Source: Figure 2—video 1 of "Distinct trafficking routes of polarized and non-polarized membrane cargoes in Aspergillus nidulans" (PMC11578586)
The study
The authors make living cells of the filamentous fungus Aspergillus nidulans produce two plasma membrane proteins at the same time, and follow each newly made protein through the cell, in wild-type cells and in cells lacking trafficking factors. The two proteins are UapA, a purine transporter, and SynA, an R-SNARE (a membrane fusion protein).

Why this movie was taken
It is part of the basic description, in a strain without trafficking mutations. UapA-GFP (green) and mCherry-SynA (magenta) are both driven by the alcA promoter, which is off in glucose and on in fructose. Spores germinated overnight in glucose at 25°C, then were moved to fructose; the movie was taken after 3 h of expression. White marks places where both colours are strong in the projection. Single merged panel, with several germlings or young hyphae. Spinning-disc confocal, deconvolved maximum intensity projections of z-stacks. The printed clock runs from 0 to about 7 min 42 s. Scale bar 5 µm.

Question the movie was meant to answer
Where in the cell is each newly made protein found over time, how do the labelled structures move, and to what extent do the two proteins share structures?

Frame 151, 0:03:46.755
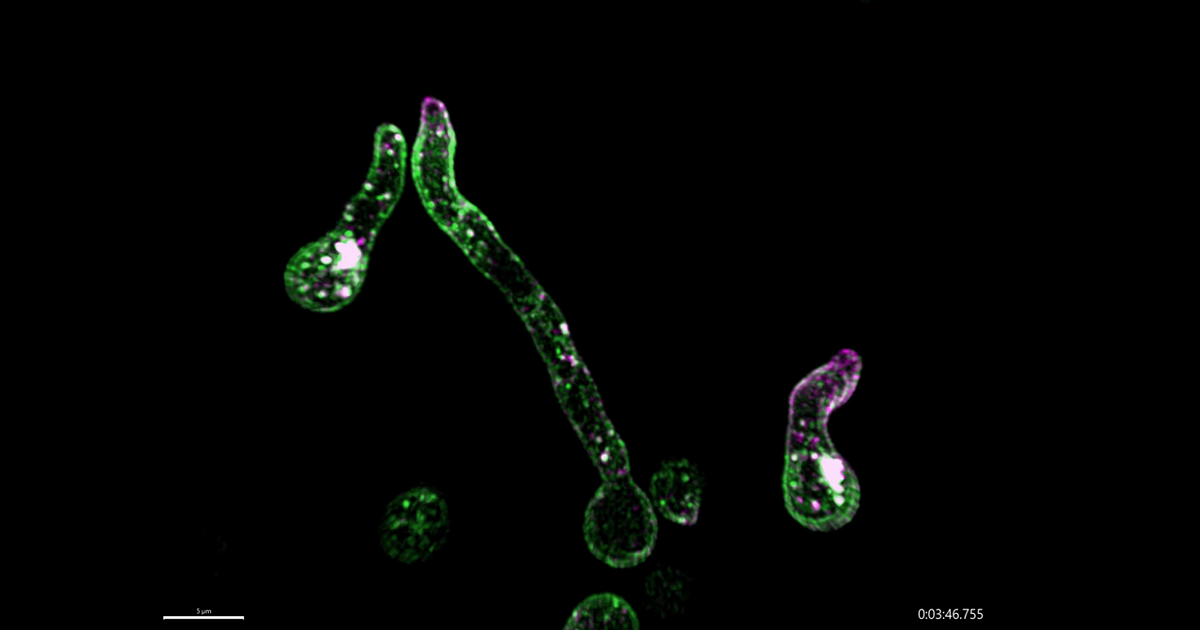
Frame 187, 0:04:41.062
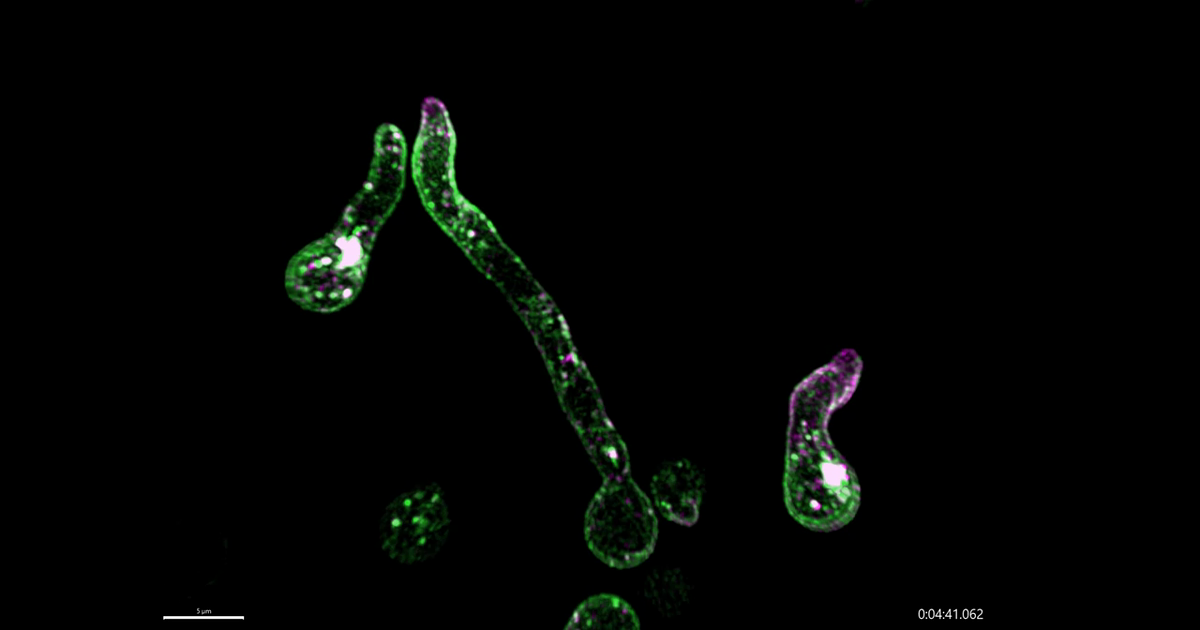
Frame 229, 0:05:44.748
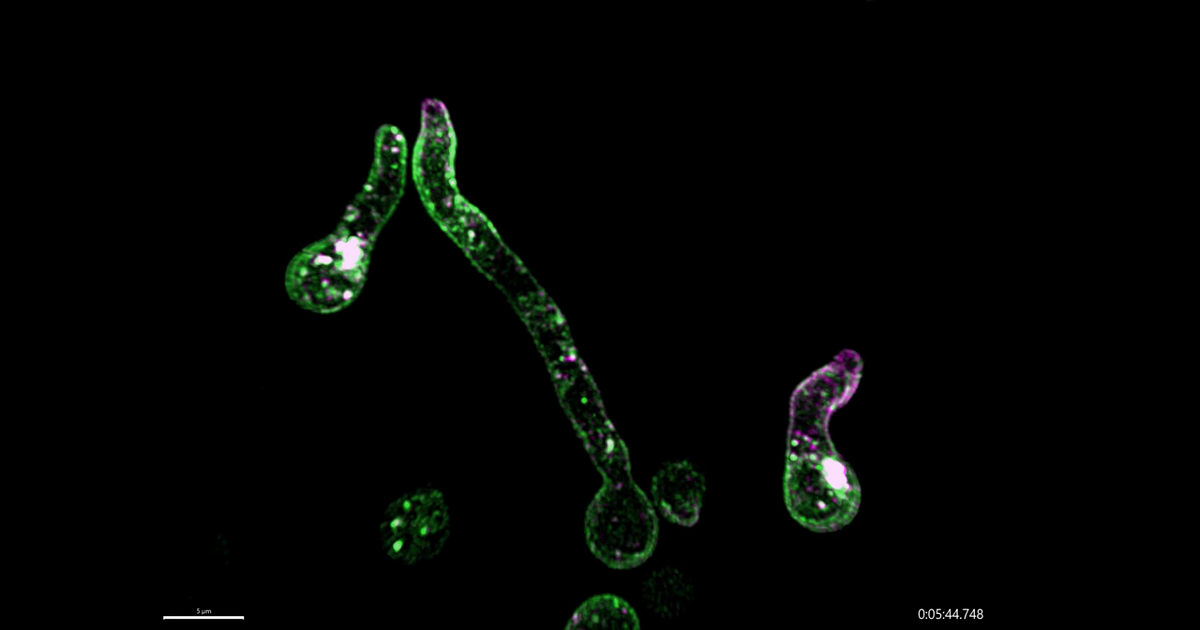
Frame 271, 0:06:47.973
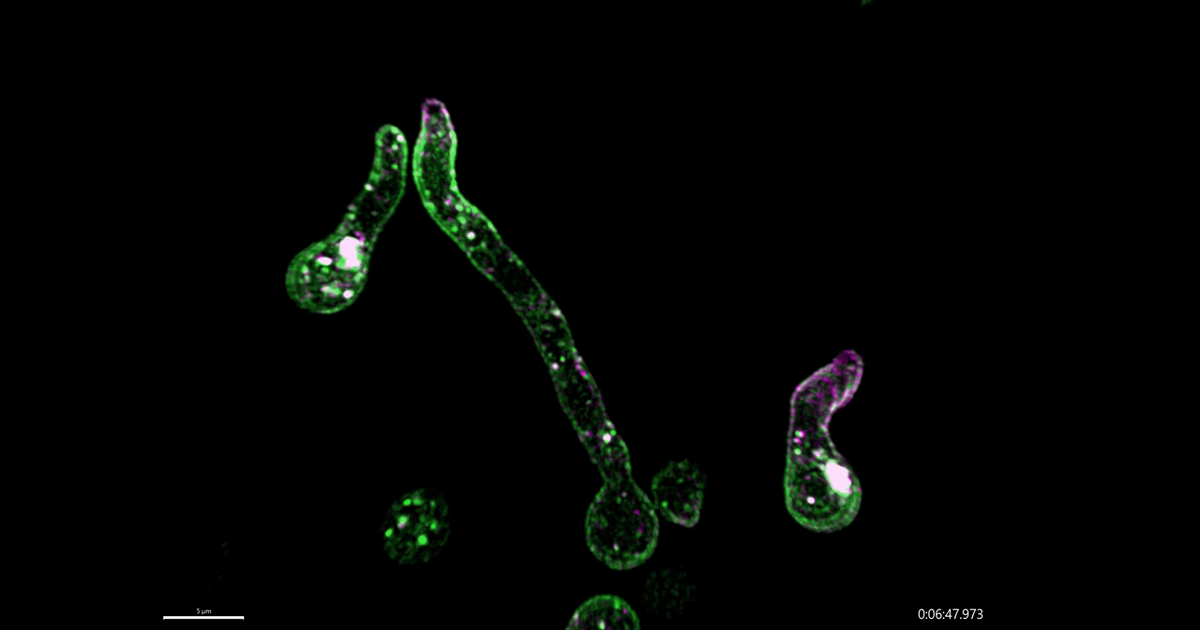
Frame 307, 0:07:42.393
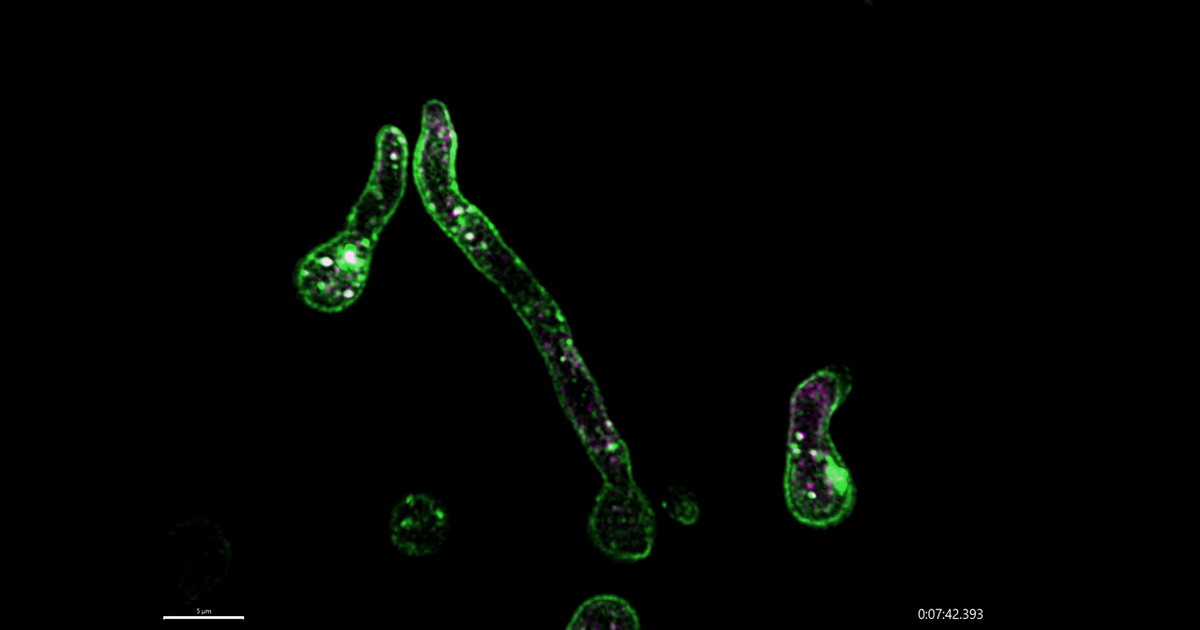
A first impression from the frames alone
One long-lived compartment repeatedly separates and reunites its UapA and SynA parts. Frames: after being compact and double-positive for minutes, the compartment shows UapA-rich and SynA-rich sides (about frames 167, 193-210 and 237), is compact again by about 245-271, then elongates and shifts at the end. It stays within about a micrometre. Knowledge: a single maturing Golgi cisterna in this fungus is expected to be shorter-lived. Inference: this may be an endosome or small vacuole with cargo subdomains, or a docking site where a SynA carrier and a UapA carrier meet. It matters because a projection counting this object as shared would hide local segregation of the cargoes.

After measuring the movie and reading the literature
Shared spot where two cargoes briefly pull apart
In one young hypha, one bright spot carrying two newly made membrane proteins stays compact for about four minutes, then moves, and in 4 of its next 25 time points the two proteins lie 0.30-0.45 µm apart before overlapping again; the paper's own figure shows the longest episode, and the movie cannot tell one two-part compartment from two touching objects or from motion between the two colour exposures.

What cannot be tested comes first. The movie is a merged projection, so neither separate z-planes nor simultaneous exposure can be checked, and no marker identifies the compartment. The claim rests on one object in one hypha of one movie; none of the 5 other movies opened carries both cargoes.

The spot sits just tipward of the conidial neck of the long hypha. The file holds 52 acquisitions about 9 s apart, each repeated six times. For four minutes the spot is nearly still and the cargoes coincide, 0.06 µm apart on average and above 0.25 µm in 0 of 25 acquisitions. Then it moves, and in 4 of 25 acquisitions UapA and SynA lie 0.30-0.45 µm apart, in three episodes around frames 163, 193-205 and 235. Polarity reverses and overlap returns. Frame 307 is a dimmer, unreliable acquisition.

A fixed colour shift is excluded. Motion between exposures is not. One camera is named, offsets start with motion and run along it, and offset rises with speed over the whole track. Across the movie, offsets are commoner on fast puncta. Against it, the late-phase correlation is not significant, the order-of-exposure test is null for this object and for 115 tracks, and a half-interval delay would give about four times the value seen. A short delay, near 0.1 interval, remains possible but explains only about 6% of the variance.

If real, the separation may be two objects in contact. UapA is stretched or lobed, SynA puncta are dense, another pair stays side by side for minutes, and SynA signal rises nearby at frames 193-199. For one compartment, SynA is displaced from the green peak rather than merely added beside it. The object is not clearly exceptional: 10 of 115 tracks here, and 20 of 67 in the SynA/late-Golgi movie, show such offsets in three or more acquisitions. Its near-stationary phase outlasts the 2 min mean TGN lifetime quoted for this fungus, but identity is open.

The source paper already shows the main episode. Figure 2A, bottom right, enlarges this compartment at 04:41-05:26 with the colours apart and together, used only as an example of rare doubly labelled puncta. Zones that mix and segregate within a Golgi or TGN are known in yeast and plants. What remains is modest: this one punctum, counted as shared, was not uniformly shared in projection at every time point. Single-plane two-camera imaging with TGN and endosome markers would decide between the readings.

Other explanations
1. Motion between or during sequential colour stacks (about 30%). For: one camera is named, so sequential exposure is likely (inference); offsets appear only after motion starts; they are nearly parallel to the preceding step at f163, 193, 199, 205 and 235 (|cos| 0.96-1.0); offset correlates with speed over the whole track (rho 0.52, p = 0.0001); early offsets correlate weakly with the next step (r 0.26, p = 0.044); in the whole movie large offsets are commoner on faster puncta (2.3% to 7.1%). Against: late-phase correlations are not significant (rho 0.29, p = 0.16; r 0.09-0.20); sign against the preceding step is opposite at f163 and f301 to f193-205 and f235; population order test null (0.05 +/- 0.39 px², 115 tracks). The step uses both channels and the travel axis is also the object's long axis, so parallel alignment alone decides nothing. Back-and-forth motion within 9 s is unseen.
2. Two objects at different depths overlapping in projection: not excluded; counted with apposed objects (about 35%).
3. Fixed misregistration: rejected (shift 0.3 px or less; polarity reverses).
4. Noise or compression: unlikely alone; early scatter 0.7-0.8 px against late offsets of about 5-7 px.

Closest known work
Nearest is the source, PMC11578586 (opened): same object and longest episode pictured; separation not named.
PMC6504898 (passages opened): yeast; zones of early and late Golgi residents mix and segregate within one cisterna, with CLEM evidence of continuous membrane; cargo moves between zones. Same: reversible two-part look. Differs: Golgi markers, proven continuity, better resolution; not two plasma membrane cargoes.
PMC7997971 (passages opened): Arabidopsis TGN has secretory and vacuolar zones marked by two R-SNAREs. Same: an R-SNARE zone on one compartment. Differs: machinery markers, identity known.
PMC5880334 (passages opened): A. nidulans; ChsB residence 58 s in TGN cisternae of 2 min average lifetime. Differs: no UapA, no subdomains.
PMC8486111 and PMC9021693: search openings only, not opened.
Left as new: only the measured offsets, the two shorter episodes and the four-minute compact phase of this one object.

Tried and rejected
Fixed misregistration and a constant half-interval exposure delay as sufficient explanations; a delay near 0.1 interval stays possible. Step/offset alignment as proof of delay: dropped, since the midpoint includes the offset. Integrated intensity as a conservation test: dropped because of saturation and neighbours; its rise at f193-199 is reported as evidence against one compartment. Fig 3 videos 2 and 3 as baselines: 4 and 14 tracks, non-colocalised pairs, approximate scale, so uninformative, although their large offsets are frequent (32% and 34%). The pair near (561,357), first-ranked for offset, is two neighbouring puncta; a spot at (469,231) stayed compact in the f73-223 montage, so most visible separation is not universal to double-positive spots. Fig 2 video 3 was decoded but its frames were not viewed; fig 2 video 2 is single-channel.

